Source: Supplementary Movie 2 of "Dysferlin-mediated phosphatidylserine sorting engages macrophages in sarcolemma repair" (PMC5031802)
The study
The authors wound the sarcolemma of single muscle fibres in live, anaesthetised zebrafish embryos (3 to 5 days old) with a two-photon laser, and film how proteins, lipids and other cells behave at the wound.

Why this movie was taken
It is part of a test of how wound size affects the fibre; this is the larger-wound case (about 4 µm or more; the sign before the number is garbled in the caption). One trunk myofibre carries two sensors: GCaMP5A (green, brighter when calcium rises) and AnxA2a-mO, annexin A2a fused to mOrange (red), a protein of the membrane repair machinery. No mutation or knock-down is stated. Four panels: GCaMP5A top left, AnxA2a-mO top right, bright field (grey) bottom left, merge bottom right. The blue arrow marks the lesion; other arrows and text were added by the authors. The printed clock runs from 0 to 1200 s; some frames are repeated. Scale bar 4 µm.

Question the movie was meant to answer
After a larger membrane wound, what happens to calcium, annexin A2a and the shape of the fibre, where and when?

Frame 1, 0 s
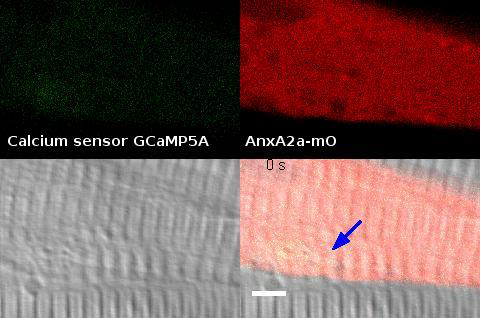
A single trunk myofibre, flanked by unlabelled neighbours, is at or near rest and still holds its shape. Its sarcolemma encloses myofibrils whose sarcomeres give the bright-field striations. At rest, pumps in the sarcolemma and sarcoplasmic reticulum keep cytosolic calcium around a ten-thousandth of the level outside, and brief release from the reticulum drives contraction. A hole in the membrane would let calcium flood in, which can trigger repair but also sustained contraction and proteolysis. Annexin A2a binds acidic phospholipids in a calcium-dependent way, so it should move from cytosol to membrane where calcium rises. The experiment asks whether a large laser wound outstrips this response.

GCaMP5A is dim through most of the fibre, so calcium is low. A faint patch near the arrowed lesion site might be a small early rise or just uneven sensor; one frame cannot tell. AnxA2a-mO fills the cytoplasm almost evenly, with no plug at the lesion site or strong rim at the sarcolemma, as expected for mostly unbound protein; the small dark spots are probably organelles that exclude it. Striations run across most of the fibre but are irregular beside the lesion site, which could be organelles, a nucleus or early damage. The fibre's edges are smooth, with no visible breach.

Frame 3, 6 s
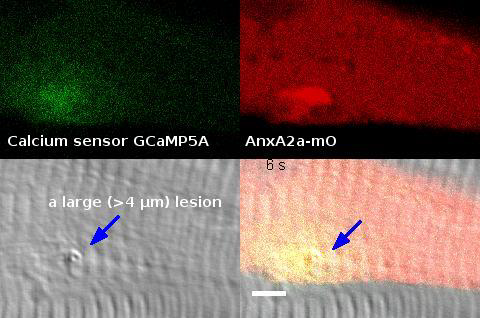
The fibre is now breached, and calcium is entering faster than it can be buffered or pumped away. GCaMP5A brightens most beside the lesion and fades along the fibre, with the far end still dim. That gradient points to a local source, probably extracellular calcium coming through the hole and perhaps store release, rather than the fibre-wide rise of a normal twitch. The faint signal at 0 s lay in nearly the same place, so it may have been an early leak, though locally richer sensor remains possible.

AnxA2a-mO has already gathered in a dense patch about 6 µm long at the wound, overlapping the high-calcium zone. Calcium-bound annexin is probably being captured on exposed acidic phospholipids as it diffuses in; the rest of the cytoplasm is not obviously depleted. The darker area beside the patch may be displaced organelles or damaged cytoplasm. A small refractile body marks the injury, but the fibre keeps its overall shape, with no clear large-scale contraction. Annexin recruitment does not yet show that the hole is sealed.

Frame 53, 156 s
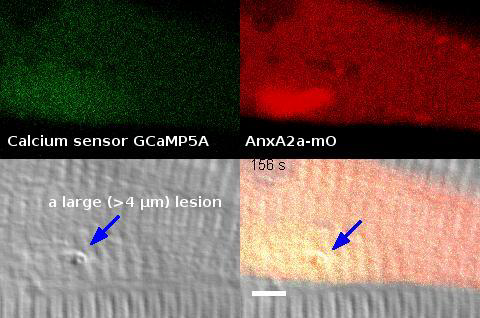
The fibre keeps recruiting annexin, yet its calcium is not returning to rest, so the patch has not restored calcium control. AnxA2a-mO changes little until about 30 s, then spreads mainly along the fibre on the calcium-rich side, filling the darker area beside it; by about 78–100 s it forms a dense plaque roughly 9 µm long and grows little after that. Annexin is probably binding newly exposed or delivered acidic membrane until most sites are filled. A few small annexin spots also appear near the sarcolemma far from the wound.

GCaMP5A stays local at first. After about 100 s, its peak softens while the signal rises across much of the fibre, still highest near the wound. Calcium is probably spreading past saturated buffers and pumps, with continued leakage or store release adding more. Diffusion of calcium trapped behind a seal would also flatten the gradient, but explains the broad rise less easily. The fibre still keeps its outline and striations, with no clear contraction.

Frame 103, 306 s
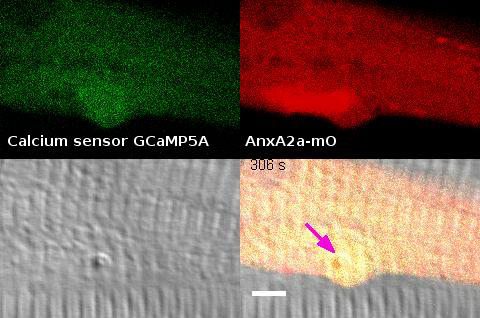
The fibre is now losing its shape at the wound, probably because sustained calcium is driving its myofibrils into local hypercontraction. From about 200 s the sarcolemma bulges outward beside the lesion. The bulge grows quickly to about 228 s, then more slowly, while the edges flanking it draw inward. The refractile body and the near end of the annexin plaque shift about 2.5 µm along the fibre toward the bulge, but organelles deeper inside move far less, so the pull is local. Osmotic swelling could add to the bulge, but explains this displacement less well.

GCaMP5A first rises across the whole visible fibre, nearly doubling by about 230 s, which weakens the idea of calcium merely spreading behind a seal. It then falls by about a quarter behind the lesion but stays high in the bulge. The fibre may be regaining a little control behind the lesion, through its pumps or partial sealing, while the bulge stays loaded. Compacted cytoplasm may add to the bulge's signal, but AnxA2a-mO is not similarly concentrated there, favouring genuinely high calcium. The plaque lengthens from about 9 to 11 µm and gains area, so annexin is probably still being added; its signal has reached the top of the display range, so its density cannot be judged. Striations are increasingly disordered near the wound and persist farther away.

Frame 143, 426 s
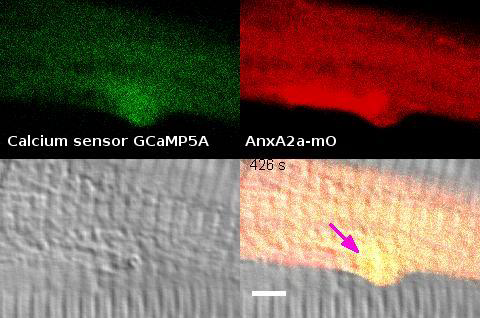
The fibre's damaged region is being dragged along its own axis, probably because hypercontraction is asymmetric and shortening sarcomeres ahead of the wound pull the weakened side with them. The bulge and refractile body travel together about 4 µm at a near-steady 2 µm per minute, so cytoplasm itself is moving, rather than a contraction wave passing through. Deeper organelles shift much less, arguing against whole-fibre drift.

The fibre is also thinning well away from the bulge. It has lost about 1 µm of width since 306 s, and about 2 µm since 156 s on the trailing side, while cytosolic AnxA2a-mO has brightened by roughly a quarter since then. Stretching alone would not concentrate the cytosol, so the fibre is probably losing water too, though a focus change could add to the brightening.

The annexin plaque's near end follows the bulge while its far end lags, so it lengthens, which suggests pulling rather than pushing from behind. The near end also broadens into the bulge, so annexin no longer clearly distinguishes compaction from calcium there. GCaMP5A remains brightest in the bulge but fades on the trailing side even as the cytosol there concentrates, so calcium there is truly falling. Striations worsen near the wound but persist ahead of it.

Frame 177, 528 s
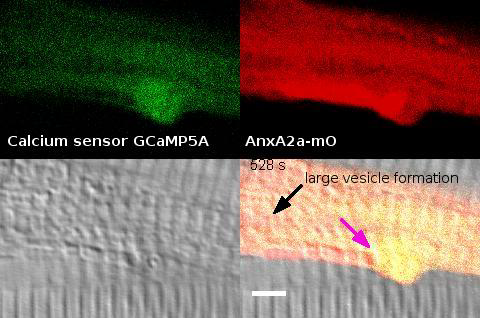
The fibre is separating into a contracted mass and a thinning, vesiculating trailing region, probably because calcium-loaded sarcomeres keep shortening toward the intact side. The bulge travels about 2.5 µm further, at roughly 1.5 µm per minute, slower than before, and the refractile body keeps close to it.

Behind the bulge, the fibre's edge draws inward and bright-field structures near the wound align along the axis, fitting tension. The whole trailing side narrows by a further 0.5–1 µm and its cytosolic annexin keeps brightening, so its contents still seem to be concentrating as it thins. The annexin plaque lengthens and gains area; its signal is at the display ceiling, so whether it dilutes cannot be told. Its dense end fills mainly the bulge's trailing half, whereas GCaMP5A fills the whole bulge; that mismatch again favours truly high calcium over compaction alone.

From about 450 s the authors mark large vesicles well behind the wound, where rounded structures become clearer in bright field. They show no clear annexin rims, and calcium is lower there. They are probably swollen sarcoplasmic reticulum, T-tubules or mitochondria, though internalised sarcolemma remains possible; water moving into them could help concentrate the cytosol. Ahead of the bulge, striations persist.

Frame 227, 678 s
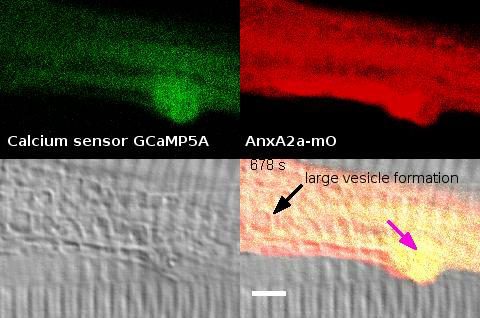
The fibre's contraction is slowing while its trailing side keeps degenerating. The bulge and refractile body now move together about 2.3 µm in 150 s, roughly 0.9 µm per minute or nearly two-thirds of the previous pace, and the bulge pushes little further outward. Its sarcomeres are probably nearing their shortening limit, running short of ATP, or working against a stiffer, stretched trailing region; the frames cannot separate these. Calcium is not the obvious limit, since GCaMP5A stays bright in the bulge.

Behind it, the fibre thins to about 10–11 µm, from some 14 µm soon after wounding, and its cytosolic annexin brightens a little more, so water loss probably continues. The axial lines sharpen into long, continuous strands, consistent with sustained tension. The rounded vesicles become larger and clearer and extend closer to the wound, suggesting continued swelling or fusion, still without clear annexin rims.

The trailing annexin plaque stays brighter than the cytosol although GCaMP5A beside it has fallen to less than half its level at 156 s or soon after, approaching rest. Annexin A2a may need little calcium to stay bound, or may be trapped in cross-linked membrane. In wounded human myotubes, annexin A2 also remains beneath the wound after resealing [PMC8877144], so its persistence does not show whether the hole is closed. Some striations ahead of the bulge persist.

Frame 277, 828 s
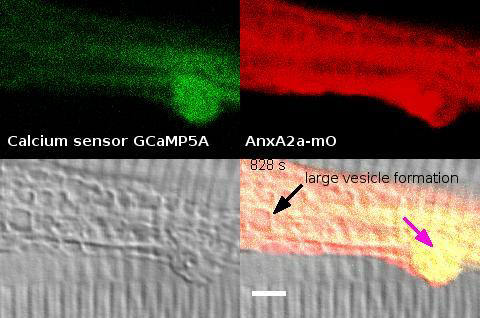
The fibre's contraction has not stalled. The bulge and refractile body are carried about another 2 µm along the axis, nearly as far as in the previous interval. They barely move at first, then go faster after about 750 s. This weakens my suggestion that sarcomeres were nearing a shortening limit or running out of ATP. A stiff trailing region yielding in steps would fit better, though that is a guess.

GCaMP5A now marks a rounder, sharply bounded mass, while the trailing cytoplasm dims further. That cytoplasm also thins by another 0.5–1 µm while its annexin signal brightens slightly, so loss of cytosol from it does not explain the dimming. Calcium therefore seems held within the clot of contracted myofibrils, probably by continuing leakage and poor exchange with its surroundings. Annexin still fills mainly the trailing half, as a dense wedge with a crisp border against the dimmer leading half. It probably remains fixed to membrane rather than redistributing to follow calcium.

Behind, the vesicles grow more distinct and some enlarge, but shift little, so the pull stays local. The fibre's outline there turns slightly uneven.

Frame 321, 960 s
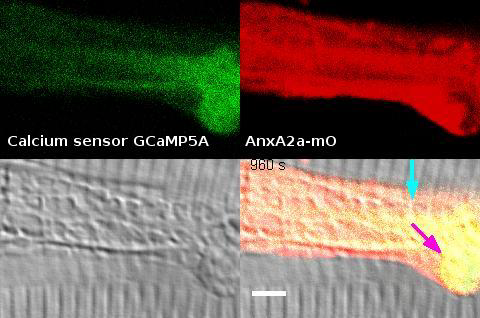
The fibre's contraction is speeding up and spreading from the wounded flank across its width, probably because myofibrils beyond the original bulge have now been exposed to enough calcium to hypercontract. The bulge travels about 3 µm further, first slowly, then covering more than half that distance after 912 s. This again weakens an ATP or shortening limit, and fits either stepwise mechanical yielding or recruitment of more myofibrils.

From about 900 s, strong GCaMP5A signal spreads from the bulge toward the opposite sarcolemma. By 960 s it reaches to within about 2 µm of it, with a rounded, disordered mass there in bright field. Annexin has not matched this spread: AnxA2a-mO stays dense on the trailing side, while a dark pocket sharpens within the calcium-rich leading half, probably where compacted material excludes it or offers few binding sites. High calcium alone therefore does not set annexin's position.

The pull now reaches the far trailing side. Vesicles and strands there, still until about 900 s, move roughly 1–1.5 µm toward the mass, most of it after 930 s, while a neighbouring fibre's striations shift only about 0.1 µm. The load of the newly contracting myofibrils is probably transmitted along the intact ones.

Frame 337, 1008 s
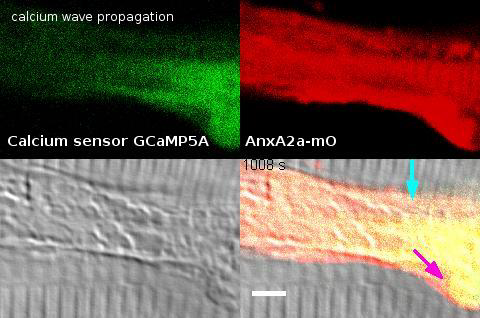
The fibre's high-calcium zone is now spreading back along it, against the direction in which its cytoplasm is being pulled. From about 990 s, strong GCaMP5A signal advances and reaches roughly 4 µm back from the contracted mass, with fainter streaks farther on, probably along the myofibrils. This is what the authors label a calcium wave. At about 0.1 µm/s it is far slower than regenerative release waves in other muscle, so leakage from progressively failing membranes or stores seems likelier. The distant trailing cytoplasm and a strip beside the opposite sarcolemma stay dim.

The mass pushes outward again by 1–2 µm and moves about 1 µm along the axis. Structures far behind it are now hauled 2.5–3 µm toward it, almost as one block, while neighbouring fibres shift only about 0.2 µm, so the pull is no longer local and tissue drift explains little. The trailing fibre is taken up where calcium is already high, close to the mass. The wounded flank moves less than the interior, and bright-field structures between them turn oblique, consistent with shear. Annexin remains dense on the trailing side; faint transverse bands in the calcium-rich region suggest some sarcomeric order survives.

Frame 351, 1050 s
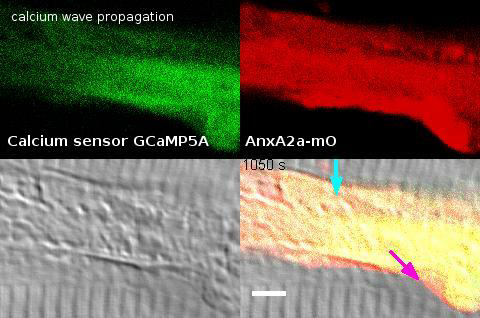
The fibre's high calcium is spreading faster into the stretched trailing region, which is now shortening itself. Strong GCaMP5A signal advances roughly 7–9 µm in 42 s, about 0.2 µm/s or twice the earlier pace. It first extends along the wounded flank, then broadens into the interior, leaving a dimmer stripe between the two. Cytoplasm ahead of it moves the opposite way, so this cannot be sensor carried along. Local store release or membrane failure, perhaps worsened by mechanical strain, would fit a progressive advance; the frames cannot separate these. The strip beside the opposite sarcolemma brightens only slightly.

The mass no longer travels forward but slips back about 0.5 µm, while the farthest visible cytoplasm moves 1.5–2 µm toward it; neighbouring fibres shift less than 0.3 µm. The region between therefore shortens by about 2–2.5 µm, mostly in the stretch the calcium front has just crossed. Myofibrils newly exposed to calcium are probably contracting, rather than merely being dragged, although strain could also be what opens the way for calcium. AnxA2a-mO does not follow the calcium front; it remains densest along the wounded flank.

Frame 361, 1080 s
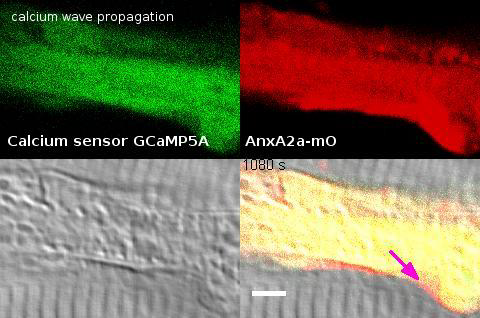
The fibre's calcium wave is still accelerating and has now crossed the rest of the visible trailing cytoplasm. Strong GCaMP5A signal advances roughly 9–12 µm in 30 s, about 0.3–0.4 µm/s, and fills the dimmer stripe left behind the earlier front. Simple diffusion should slow and weaken with distance, so calcium is probably being added along the way, by store release or by strain opening membranes as the pull arrives. This gives store release more weight than I gave it at 1008 s, although the wave remains far slower than classical regenerative waves.

Part of the strip beside the opposite sarcolemma also brightens, leaving a dim lane and a dark pocket, perhaps a nucleus or another sensor-poor compartment. Distant trailing structures move a further 0.7–1 µm toward the contracted mass once slight tissue drift is allowed for, while the half nearer the mass, already calcium-loaded, shifts together with little further shortening. The zone of shortening has thus moved outward along the fibre with the wave, as expected if each stretch contracts when calcium reaches it. AnxA2a-mO shows no matching advance during these 30 s.

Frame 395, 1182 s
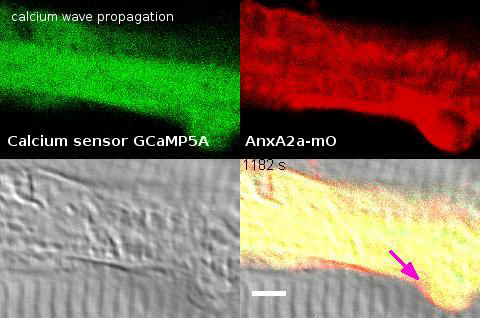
The fibre's annexin is now leaving the cytosol for internal structures, a delayed response that follows the calcium wave. From about 1110 s, the even AnxA2a-mO signal breaks up near the contracted mass. By about 1146 s the patchiness has spread into the trailing cytoplasm, and by 1182 s spots, rings and short transverse bands stand out against a dimmer background through most of the visible fibre. GCaMP5A still fills much of this region evenly, so sensor-free gaps or bulk loss of cytosol cannot easily explain it. Annexin is probably binding vesicles, reticulum or T-tubules.

The delay fits calcium still climbing after the wave passed: GCaMP5A in the far trailing part rises about 40% more after 1080 s. Yet annexin A2 is among the more calcium-sensitive annexins [PMC8877144], so a high threshold may not be the whole story, and delayed breakdown of internal membranes could expose new sites. In another movie of this study, the authors describe dead fibres as showing annexin A2a precipitated on internal membranes, so the change may mark a fibre past rescue.

The old plaque stays dense. The whole visible fibre shifts back about 1 µm, with neighbouring tissue moving more than half as far, and shows little further net shortening.

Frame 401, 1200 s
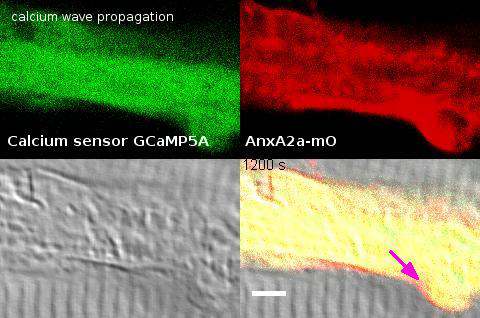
The fibre shows no recovery over these last 18 s: its calcium stays high and its shape does not measurably change. GCaMP5A remains bright from the contracted mass through most of the trailing cytoplasm about two minutes after the wave crossed it. A healthy fibre clears calcium from a twitch within a fraction of a second, so pumps are probably failing or overwhelmed by continued leakage. The sensor's signal has levelled off and may be saturated, which could hide further change.

AnxA2a-mO keeps its spots and short bands on a dimmer background, as patchy as before, so the internal binding is not a brief fluctuation. The wound plaque also stays dense. After this larger wound, then, annexin gathered early and persisted, but neither calcium control nor fibre shape was preserved. The thinning, vesicles, contraction, calcium spread and internal annexin binding fit a dying fibre, although the movie ends before death is shown.

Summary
A muscle fibre's sarcolemma holds calcium out; a hole admits it, which recruits annexin A2a for repair but can also drive hypercontraction. By 6 s calcium had risen beside the lesion and AnxA2a-mO had formed a patch, which grew to a dense plaque about 9 µm long by roughly 100 s. GCaMP5A then rose across the fibre to about 230 s. Behind the wound it later fell most of the way back, but never quite to rest, while the wounded flank stayed loaded. That flank bulged from about 200 s and moved along the fibre axis as a calcium-rich mass, probably pulled by hypercontracting sarcomeres. The trailing side thinned from about 14 to 9–10 µm by 828 s while its cytosolic annexin brightened, suggesting water loss as well as stretch, and large vesicles formed from about 450 s. By 960 s high calcium crossed most of the fibre's width. From about 990 s it spread back through the trailing cytoplasm, accelerating from about 0.1 to 0.3–0.4 µm/s by 1080 s, and that cytoplasm shortened as it passed. Annexin then left the cytosol for internal structures (1110–1182 s). At 1200 s calcium remained high and the shape had not recovered.

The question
The movie answers this clearly for where and when, but only partly for why. Calcium rises at the wound by 6 s, concentrates in the bulge by 306 s and fills most of the visible fibre by 1080–1200 s. Annexin accumulates at the wound by 6 s, remains there to the end, and redistributes internally after about 1110 s. Shape fails from about 200 s, with bulging, thinning, displacement and vesicles. Annexin recruitment was therefore not enough to preserve this fibre. In the study's smaller-wound movie, calcium stays beside the lesion, annexin becomes visible there only after about 240 s, and the fibre keeps its width and striations to 1200 s. That supports a size effect, but with one fibre each it does not prove it. Neither a leak dye nor a death marker shows whether the plaque ever sealed or the fibre died.

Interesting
First, the late calcium front accelerates, and the zone of shortening moves with it while cytoplasm ahead is pulled the other way. Calcium is probably added along its path, by store release or strain-opened membranes; I am fairly confident of the acceleration, not the source or whether calcium or strain leads. Block ryanodine receptors, remove external calcium, or inhibit myosin, and compare front speeds.

Second, annexin moves to internal spots, rings and bands about a minute after the wave. The authors describe the same precipitation in dead fibres, so it may mark membrane breakdown as well as rising calcium. I am confident of the redistribution, unsure of the cause. Image a low-affinity calcium sensor, a phosphatidylserine probe and a membrane-integrity dye, alongside a calcium-binding-dead annexin.

Third, the plaque persists where GCaMP5A is low (678–828 s) and does not fill the calcium-rich half of the bulge. Annexin may be locked into cross-linked membrane, and calcium beside the plaque falls as if it partly seals; I am moderately sure of the first and unsure of the second, since the display saturates in the plaque. Test by photobleaching the plaque, chelating calcium after it forms, and adding a leak dye late.

